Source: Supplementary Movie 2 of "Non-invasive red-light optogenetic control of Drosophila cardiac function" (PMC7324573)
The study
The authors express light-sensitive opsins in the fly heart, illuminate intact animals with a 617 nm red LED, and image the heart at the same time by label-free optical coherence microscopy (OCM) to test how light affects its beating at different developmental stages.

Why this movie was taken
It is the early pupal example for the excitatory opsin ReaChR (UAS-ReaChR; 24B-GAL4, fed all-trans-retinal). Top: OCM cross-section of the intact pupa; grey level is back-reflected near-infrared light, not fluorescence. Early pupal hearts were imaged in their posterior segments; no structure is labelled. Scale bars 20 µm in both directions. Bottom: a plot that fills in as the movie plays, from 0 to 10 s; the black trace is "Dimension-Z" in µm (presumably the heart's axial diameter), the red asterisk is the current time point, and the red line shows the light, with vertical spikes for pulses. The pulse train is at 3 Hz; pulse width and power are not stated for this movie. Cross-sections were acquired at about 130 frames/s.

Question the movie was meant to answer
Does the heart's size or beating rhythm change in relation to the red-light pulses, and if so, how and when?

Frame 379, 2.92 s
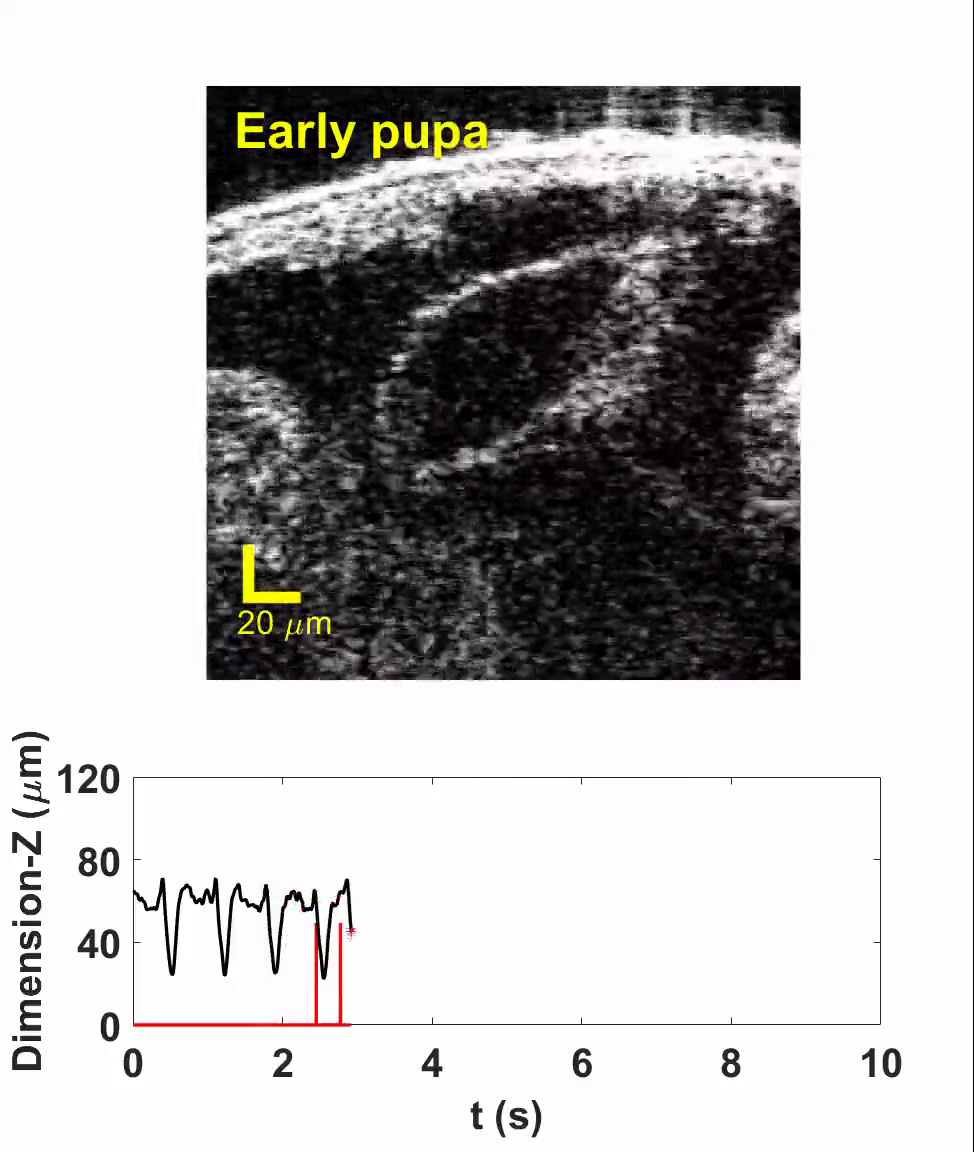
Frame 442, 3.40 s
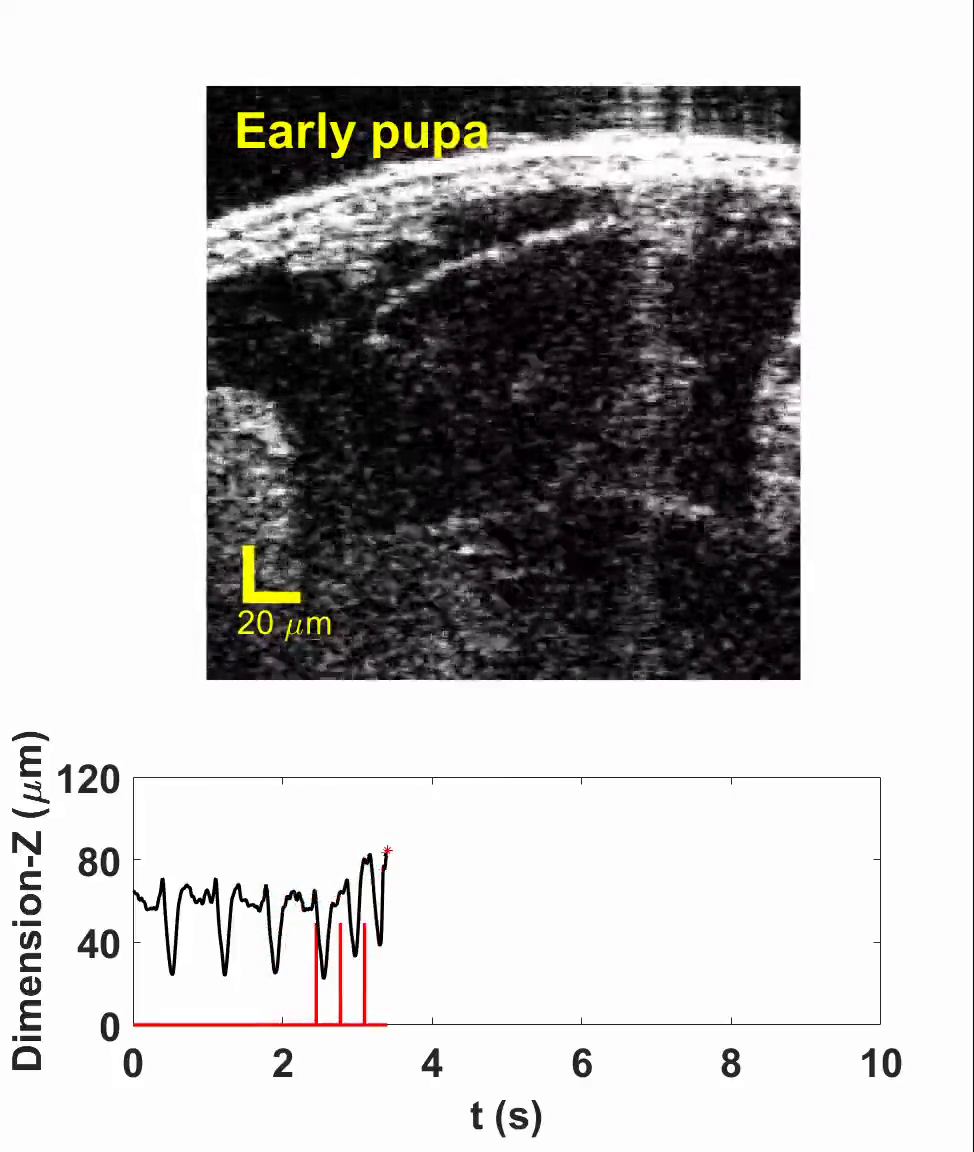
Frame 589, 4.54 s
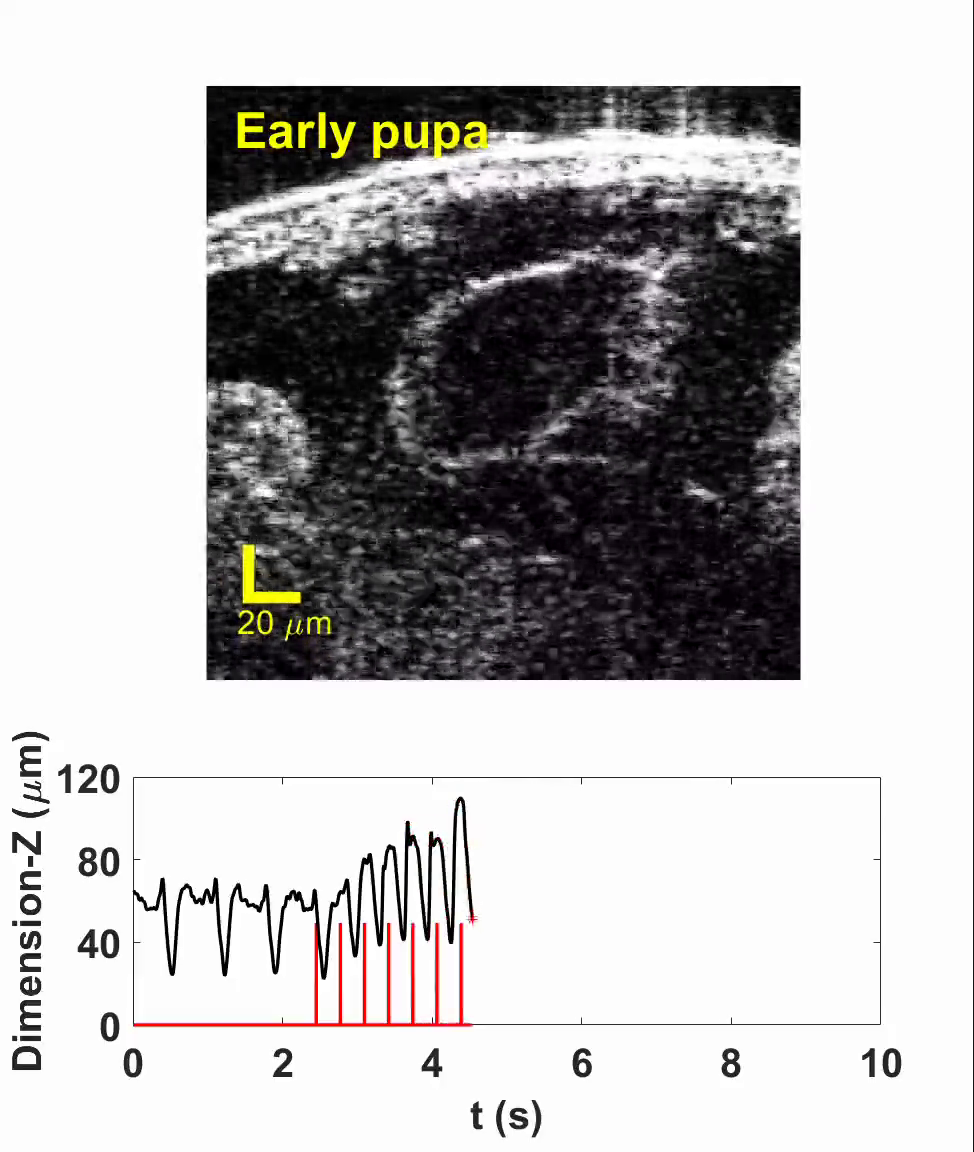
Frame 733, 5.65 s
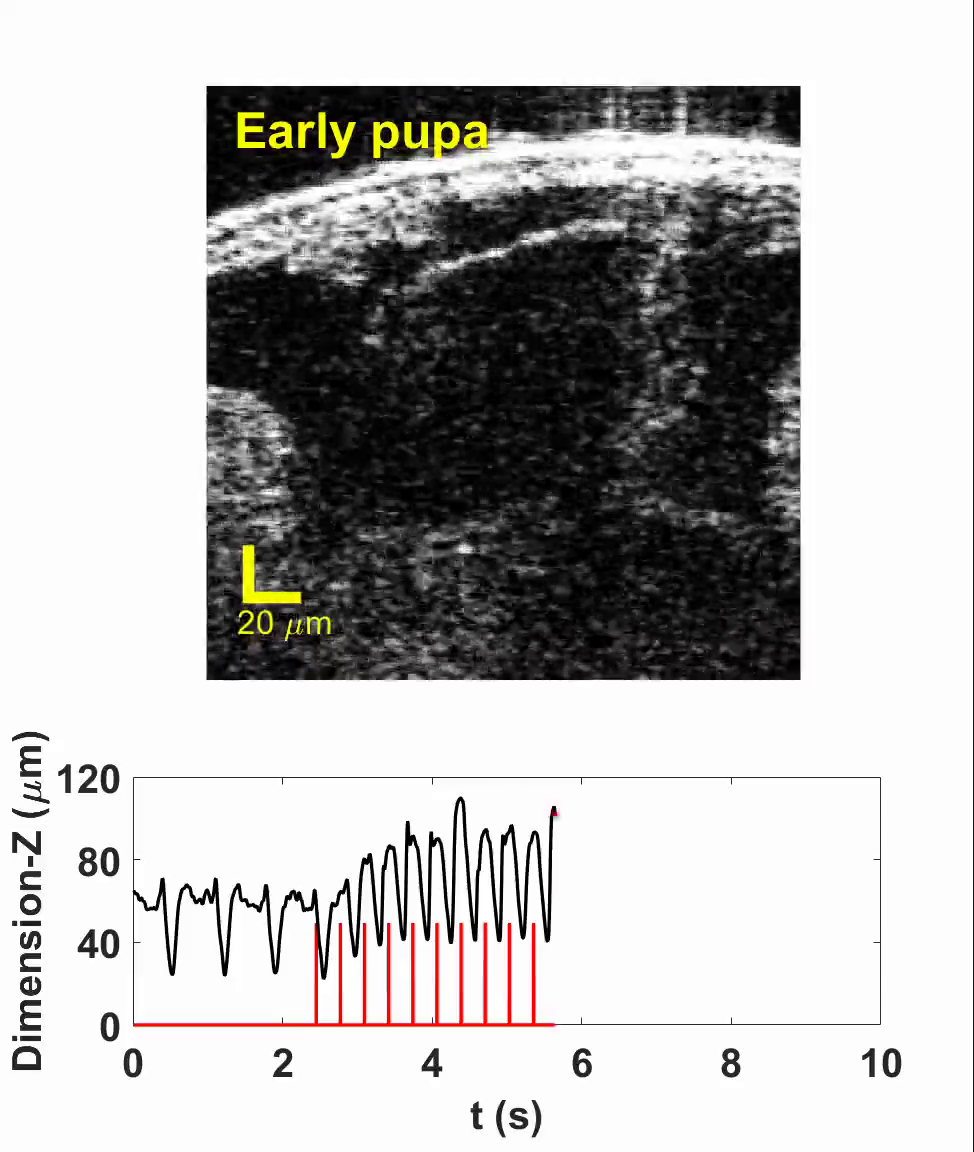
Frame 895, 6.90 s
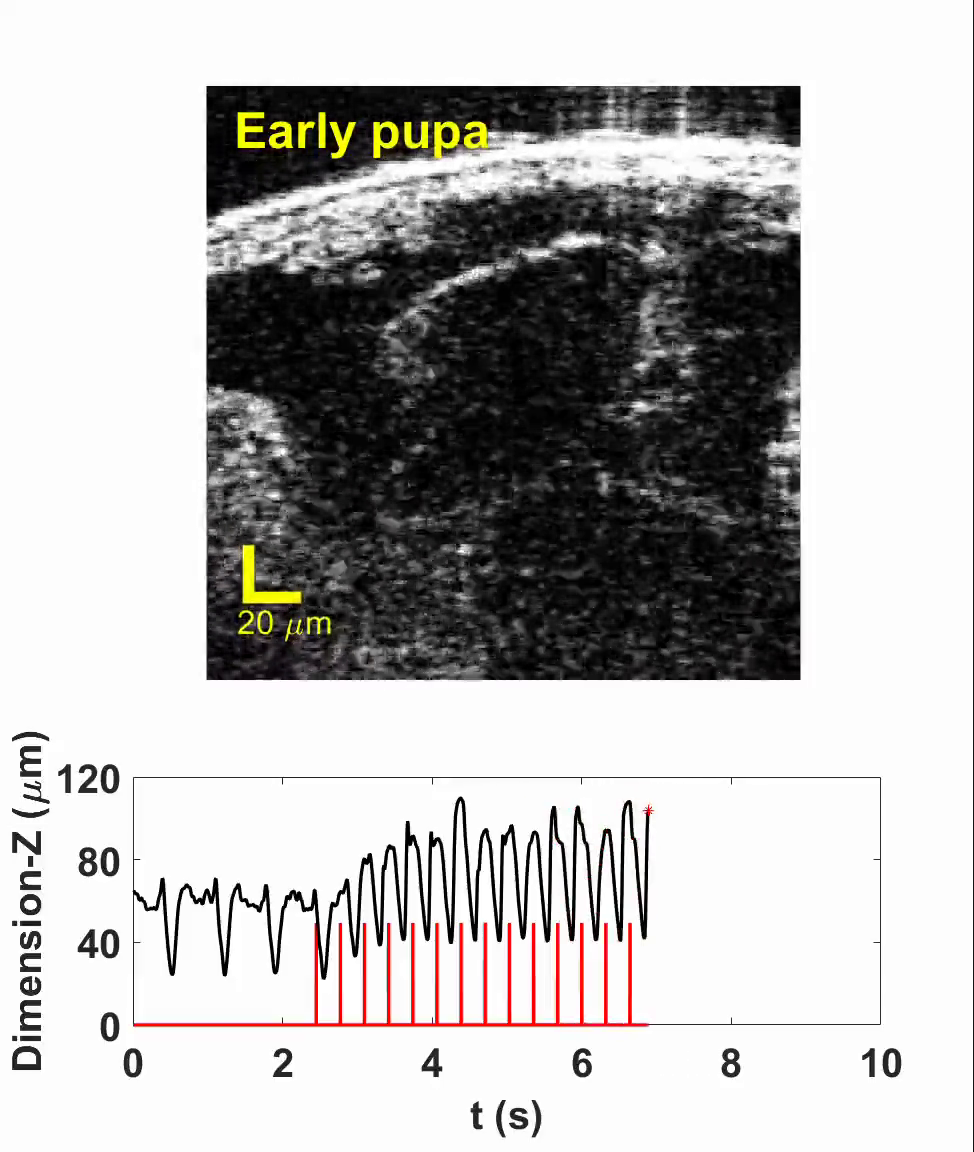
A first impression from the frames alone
The paced tube changes shape as well as size: deeper axially but narrower across, so axial diameter probably overstates filling. Seen: before light the filled tube is a wide, oblique ellipse reaching toward the neighbouring fat body (0.86, 1.43 s). In paced fillings (5.14, 5.42, 5.71 s) it stands more upright. Its far lateral wall lies clearly further inward while the near lateral wall is in a similar place. The fat body on that side has moved away, so the gap between them widens. The axial trace rises from about 65 to 94-108 µm over the same period. Inference: part of the 'enlargement' may be rounding, rotation or a different section level, and cross-sectional area may rise much less than the trace suggests. Caveat: a vertical bright streak lies near the far wall and can mimic it in filled frames; the wall is more certain in contracted frames such as 4.57 and 4.85 s.

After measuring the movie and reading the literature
Paced fly heart gets deeper but narrower
In one light-paced early pupa the plotted depth of the filled heart rises about 50%, but its filled cross-section hardly changes because the outline also becomes narrower and rounder, and it is untested whether the same slice of heart stayed in view.

The deciding test, following the same heart segment in three dimensions, cannot be run on a single cross-section. What follows describes one animal and one light train.

The first reader's observation is real. Before light the filled tube is a wide, slanted wedge reaching toward the right-hand fat body; in paced fillings it is a rounder, more upright oval. Horizontal extent falls from 142 to about 98-108 µm. The near wall stays put (181 versus 182 px). The outer far wall, present in 5 of 5 unpaced beats, is missing in 11 of 11 paced beats (p=0.0005), at a place outside the vertical streak. The fat body withdraws about 21 µm and returns.

The inference that depth overstates filling holds for filled frames here. The trace rises from about 60 to 94 µm, while hand-outlined area changes by -6 to +8%, with about 10% boundary error on each outline. Automatic attempts on filled frames failed, so this area result has no independent check. Depth gain varies from about 14% on the left of the tube to over 80% where the granular mass had bounded it. Against a shape-only account, the contracted lumen grows from about 1,000 to 2,400 µm² in the 7 paced beats that could be segmented, and returns.

The same level of heart probably did not stay fully in view. The oval body and granular mass fade, a new deep line appears and the change reverses, while the cuticle changes little. The wedge returns with the first spontaneous beat at 8.07 s. I infer a mixture of sliding and reshaping. The mover is untested: light-driven body muscle is possible with this driver and spot, but flanking tissue also moves in NpHR early pupae, where light inhibits.

The narrowing repeats in 0 of 2 testable movies. The larval tube widens and its area grows more than the trace; the late pupal tube deepens without narrowing. So axial depth matched filled area poorly in this early pupa and in the larva, in opposite directions; no wider rule is claimed.

The source paper plots the axial enlargement and loss of a bright band in Fig. 2b, in three of three trains and not in WT, without comment in the text read. Its rate claims are unaffected. The same group later used lumen area, including for a ReaChR-paced early pupa. What remains is a useful measurement caution from one animal.

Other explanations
1. Change of section level only: about 22%. For: two landmarks vanish and return, a new line appears. Against: gradual passage between shapes from 2.5 to 3.2 s with the same dorsal wall and an unmoved near wall.
2. In-plane reshaping of one segment only: about 15%. For: gradual onset, reset on a beat, fat-body withdrawal. Against: the oval body and mass fade rather than reappear elsewhere in the frame.
3. True overfilling in proportion to the trace: about 4%. Against: filled area nearly flat. For: contracted lumen grows about 2.4-fold.
4. Streak or outlining error creates the narrowing: about 4%. Against: the missing wall lies outside the streak and returns. For: filled outlines are hand-drawn and the automatic check on them failed.

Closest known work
Nearest opened: PMC10710430 (FlyNet 2.0+, same group, 2023). It segments the whole lumen in OCM, computes fractional shortening from area and plots area for an early pupa paced with ReaChR (Fig. 4d; figure not seen). Same: area as measure, opsin, stage. Differs: GMR88D05-GAL4 driver; the passages read do not compare axial depth with area or describe a shape change, and they call 2D+time recording less sensitive to sample motion.
What is left as new: one recording in which axial depth and filled area disagree during pacing, with loss and return of landmarks.
PMC7324573 (source, opened): axial depth only.
Not opened: PMC4758921 (ChR2 in larval heart), PMC6447591 (automated fly OCT chamber segmentation). The 2015 ChR2 pacing paper was not found by search and not checked.

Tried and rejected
- Automatic segmentation of filled frames leaked in the main movie; not used. So filled area has no independent check.
- Automatic ventral-wall depths failed in most beats and were non-significant (x=250 p=0.10, x=330 p=0.27, x=400 p=0.91): an uninformative test, not support. The automatic left wall at y=180 also failed in several paced beats (p=0.82).
- Automatic contracted area leaked in 6 of 13 beats from 3.28 to 7.49 s.
- Against a general rule that axial depth overstates filling: at the strictest threshold larval filled area goes 3,250 to 9,660 µm² (includes leaks) with trace 71 to 84 µm; late pupal 1,340 to 2,390 µm² with trace 29 to 48 and width 70 to 74 µm. Values depend on threshold; late pupal post-light area stays high (2,370 µm²) with trace back at 29.
- Adult: section and surface differ between epochs; no comparison.

